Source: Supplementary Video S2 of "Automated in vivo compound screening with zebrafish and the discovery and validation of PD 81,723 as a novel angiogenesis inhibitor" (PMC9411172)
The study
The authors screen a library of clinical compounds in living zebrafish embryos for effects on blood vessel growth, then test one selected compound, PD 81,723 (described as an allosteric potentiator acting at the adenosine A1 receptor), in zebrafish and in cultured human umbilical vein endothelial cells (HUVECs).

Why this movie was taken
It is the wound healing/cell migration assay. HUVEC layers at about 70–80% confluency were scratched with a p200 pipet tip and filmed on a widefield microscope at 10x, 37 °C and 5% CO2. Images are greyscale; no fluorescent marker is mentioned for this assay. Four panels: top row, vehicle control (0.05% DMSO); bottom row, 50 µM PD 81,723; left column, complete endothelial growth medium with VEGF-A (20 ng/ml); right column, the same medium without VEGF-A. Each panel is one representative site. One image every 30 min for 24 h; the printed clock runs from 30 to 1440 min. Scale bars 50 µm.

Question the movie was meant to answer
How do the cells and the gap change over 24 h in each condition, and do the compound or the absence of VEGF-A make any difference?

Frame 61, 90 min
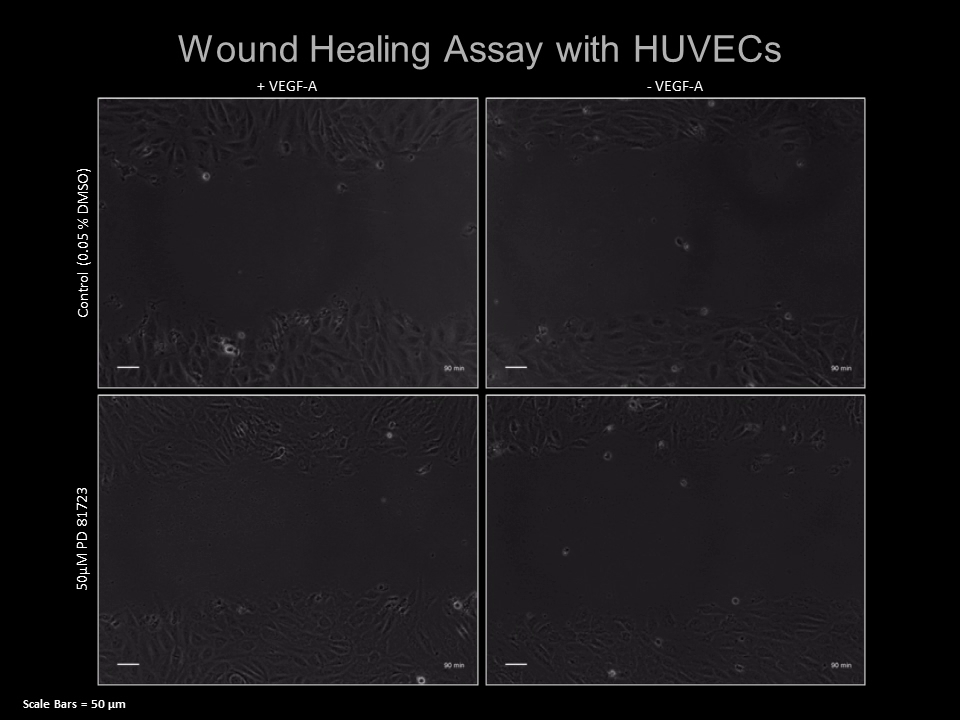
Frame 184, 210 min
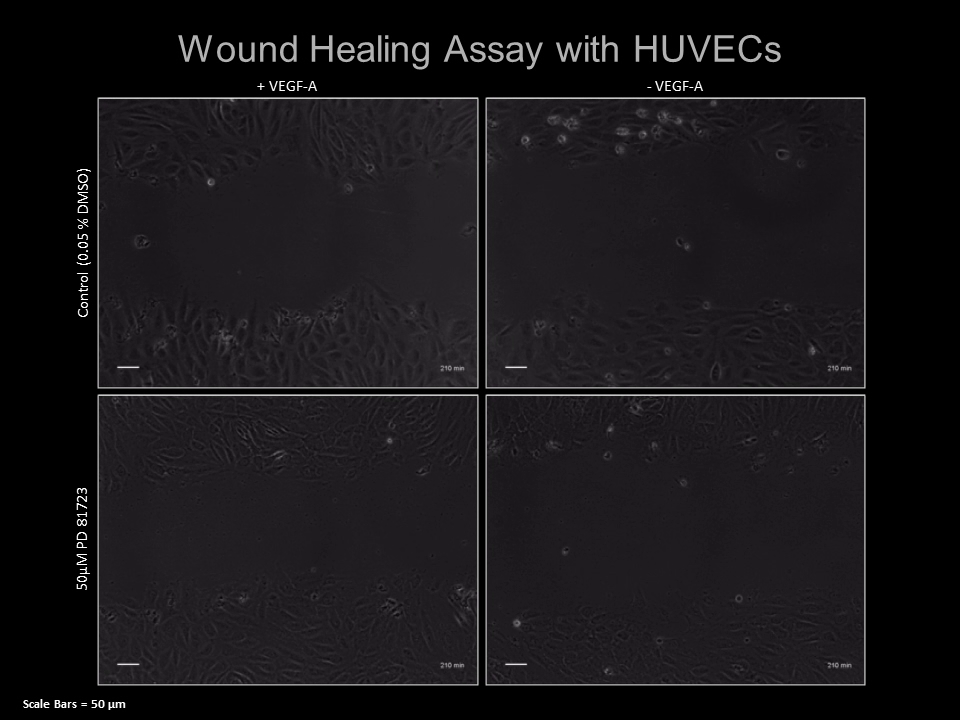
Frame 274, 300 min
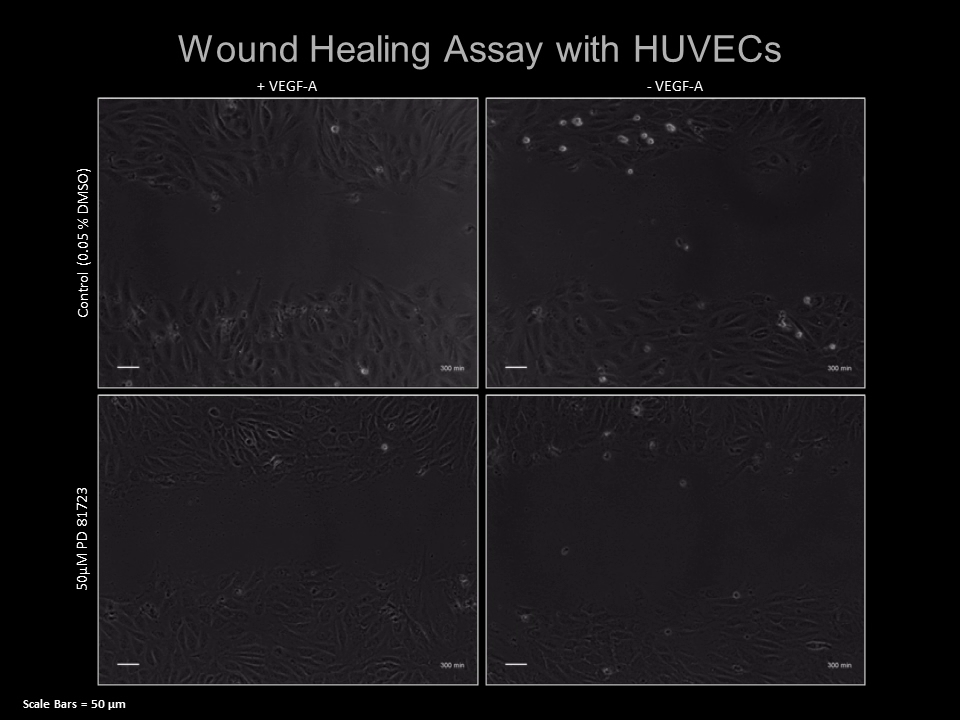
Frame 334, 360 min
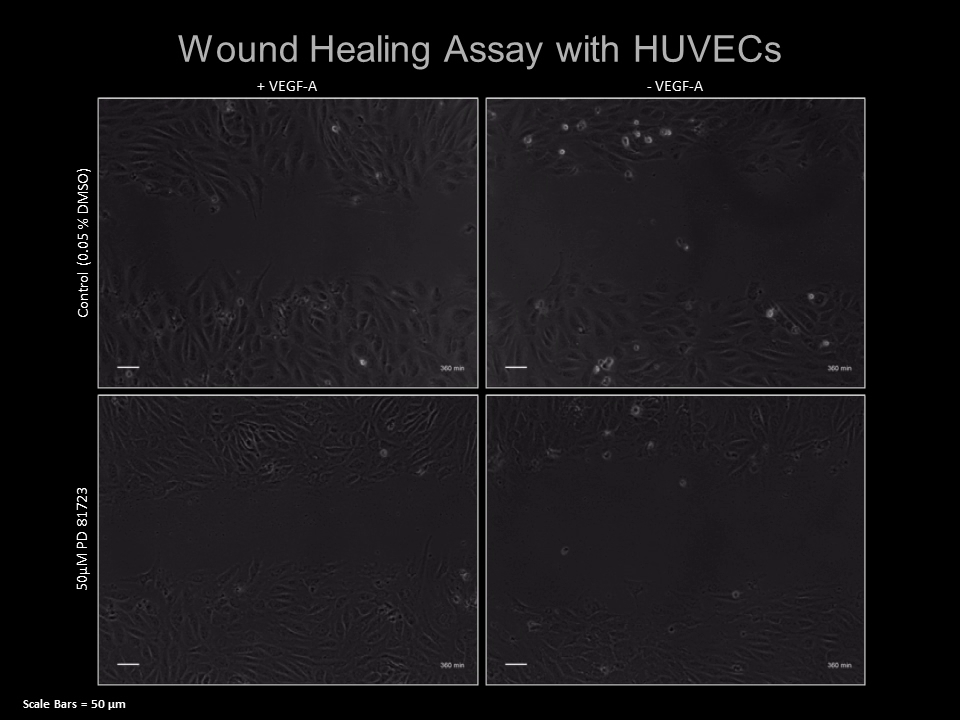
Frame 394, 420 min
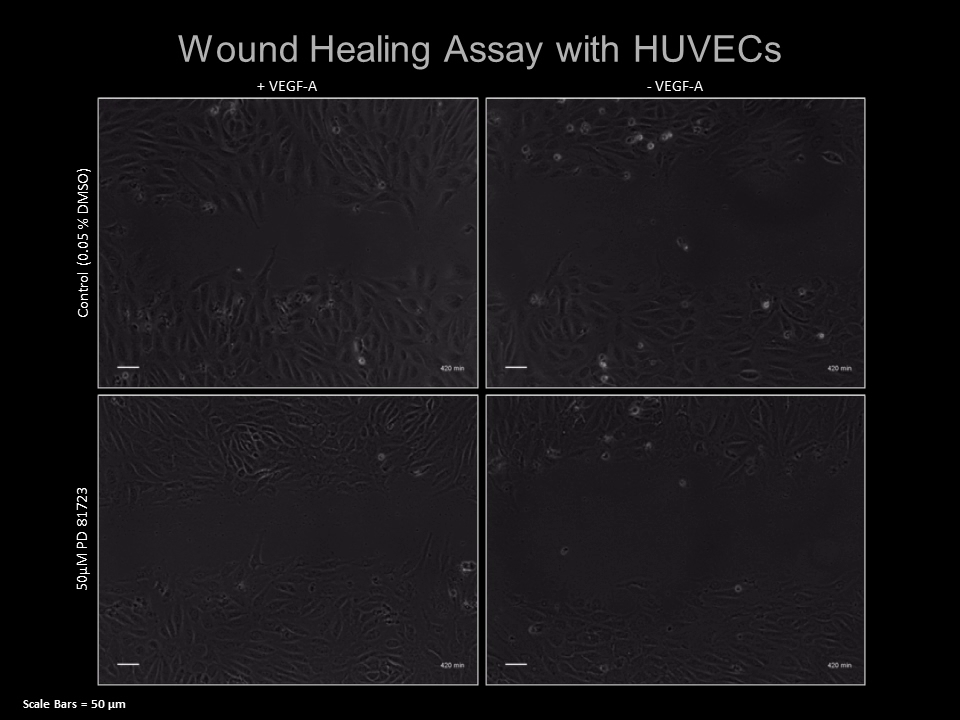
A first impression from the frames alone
The compound slows closure even without added VEGF-A, by more than the two single effects predict. From the frames (earlier measurements, 90-570 min), gaps narrow by about 32 µm/h in vehicle with VEGF-A, 22 without VEGF-A, 21 with compound plus VEGF-A and 8 with compound alone. Independent proportional effects would predict about 14 µm/h for the combination, and simple subtraction about 11. Inference: if PD 81,723 acted only by blocking the response to added VEGF-A, it should do little where none is added. Instead it seems to hit VEGF-A-independent motility, such as the response to other medium factors, adhesion or general fitness, and VEGF-A partly rescues the cells. One site per condition makes the excess over 14 tentative; the slowing without VEGF-A is much clearer.

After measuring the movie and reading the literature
Drug slows wound closure even without added VEGF
In one filmed scratch per condition, PD 81,723 about halves the closing speed of endothelial wounds given no VEGF-A, which the paper already plots as 'no wound closure'; whether the two treatments reinforce each other cannot be settled from this film.

The test the title needs came out inconclusive: the combined slowing is not reliably greater than subtracting the two single effects, and one site per condition cannot measure well-to-well variation. The simpler claim, that PD 81,723 slows closure when no VEGF-A is added, holds.

Endothelial cells scratched apart normally crawl back together, and VEGF-A speeds them. Over 48 stills, gaps closed between 90 and 570 min at about 35 µm/h in vehicle with VEGF-A, 28 without, 23 with compound plus VEGF-A and 12 with compound alone. Compound alone was slowest in 5 of 5 measures, on both edges, and at matched gap width. Drift was small and its starting cell density was not lower. At 24 h it was the only one of four wounds still open, though its speed varied over time rather than staying fixed.

Against independent proportional effects, compound alone was slower than predicted in 5 of 5 measures, but two of three bootstrap limits sit just above zero. Against subtraction the difference spans zero at 3 of 3 thresholds, and vanishes in one window. The paper's closure times do not settle it: the two speed models predict closure at about 1290 or 1430 min, near the end of filming.

The main fact is already in print. Fig 6B marks this condition 'No Wound Closure' in three wells, and text and caption say so. Fig 6C shows DNA synthesis falling with or without VEGF-A.

Mechanism is untested. Blocking only the response to added VEGF-A cannot explain the slowing, but 'VEGF-A-independent' goes too far. The cells contain VEGF-A, and vehicle cells without added VEGF-A still show phosphorylated VEGFR-2, which compound removes. Loss of self-made VEGF signalling is a live rival, and the reader's own refuting condition is not ruled out.

One loose end remains. The authors blame lost VEGFR-2, yet added VEGF-A still speeds compound-treated cells by 8-11 µm/h, at 3 of 3 thresholds in one site pair. The gain is not shown to exceed that in vehicle. Receptor loss may come later than the hours measured, since blots were taken at 24 h. A time course of VEGFR-2 alongside front speed, with VEGFR-2 and A1 inhibitor arms, would decide.

I judge the slowing real and already in the source paper, the interaction unproven, and the mechanism open.

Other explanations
1. Loss of autocrine VEGF signalling (about 35% as a substantial contributor). VEGF-A is present in all conditions (Fig 8B); VEGFR-2 and phospho-VEGFR-2 bands exist in vehicle cells without added VEGF-A and vanish with compound (Fig 8E; seen again on uncropped blots, Fig S4). So slowing without ADDED VEGF-A does not prove VEGF-INDEPENDENT action. Against it as sole cause: compound-treated cells still gain 8-11 µm/h from added VEGF-A (C+ minus C- above zero at 3 of 3 thresholds).
2. No true interaction (about 60%). Subtractive excess spans zero at 3 of 3 thresholds. From Fig 6B bars read by eye, proportional speeds predict closure at about 1293 min (1094-1528) and subtractive speeds about 1433 (1125-2010); so non-closure by 1440 min is only weakly surprising, although simple addition of delays predicts 1220 (1071-1369).
3. Cell death: annexin V/PI shows no rise, if anything lower (Fig 7). About 10%; non-lethal loss of fitness is not excluded and is compatible with the best explanation.
4. Segmentation, brightness or drift: ranking survives 5 of 5 measures. About 3% for the slowing; the size of the excess does depend on threshold.
5. Geometry or density: C- is not sparser than V- (1014 against 810 per mm2) and is slower at matched width. About 5%. Well or donor differences remain untested in the film.

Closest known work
PMC9411172 (source, opened): nearest known result, same experiment. It already reports that the combination does not close and that BrdU falls regardless of VEGF-A. Left as new: front speeds, the test against two null models (inconclusive), and the VEGF-A gain kept under compound.
PMC4820704 (opened at passages): JQ1 suppresses VEGF-induced HUVEC wound migration and VEGFR-2/eNOS activation. Differs: tested against VEGF stimulation in serum-free medium; no JQ1-without-VEGF wound arm found in the passages read.
PMC12785545 (opened at passages): in choroidal endothelium an adenosine agonist promotes migration and an A1 antagonist blocks it, the opposite direction to PD 81,723; different cells and drugs.
PMC7370103 (abstract opening only): endogenous VEGF-A acting through VEGFR-2 in HUVECs, a lead for the autocrine rival.
PMC6433648 (abstract opening only): A1 enhancers at the receptor.

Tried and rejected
Drift, brightness normalisation, threshold, time window, matched width and starting density: none removed the slowing. Against the finding: excess over subtraction not established at 3 of 3 thresholds; strict threshold 300-570 min shows no excess over it; C- speed is not constant; and the larger VEGF-A gain under compound, claimed in my first draft as possible, is not distinguishable from vehicle. At the loose threshold even V+ and V- are not cleanly separated (ratio 0.98-1.39). Apoptosis as cause not supported. Could not be run: replicate sites, inhibitor arms, division counts by eye. Literature searches on PD 81,723 in endothelium returned only the source paper as a direct match.

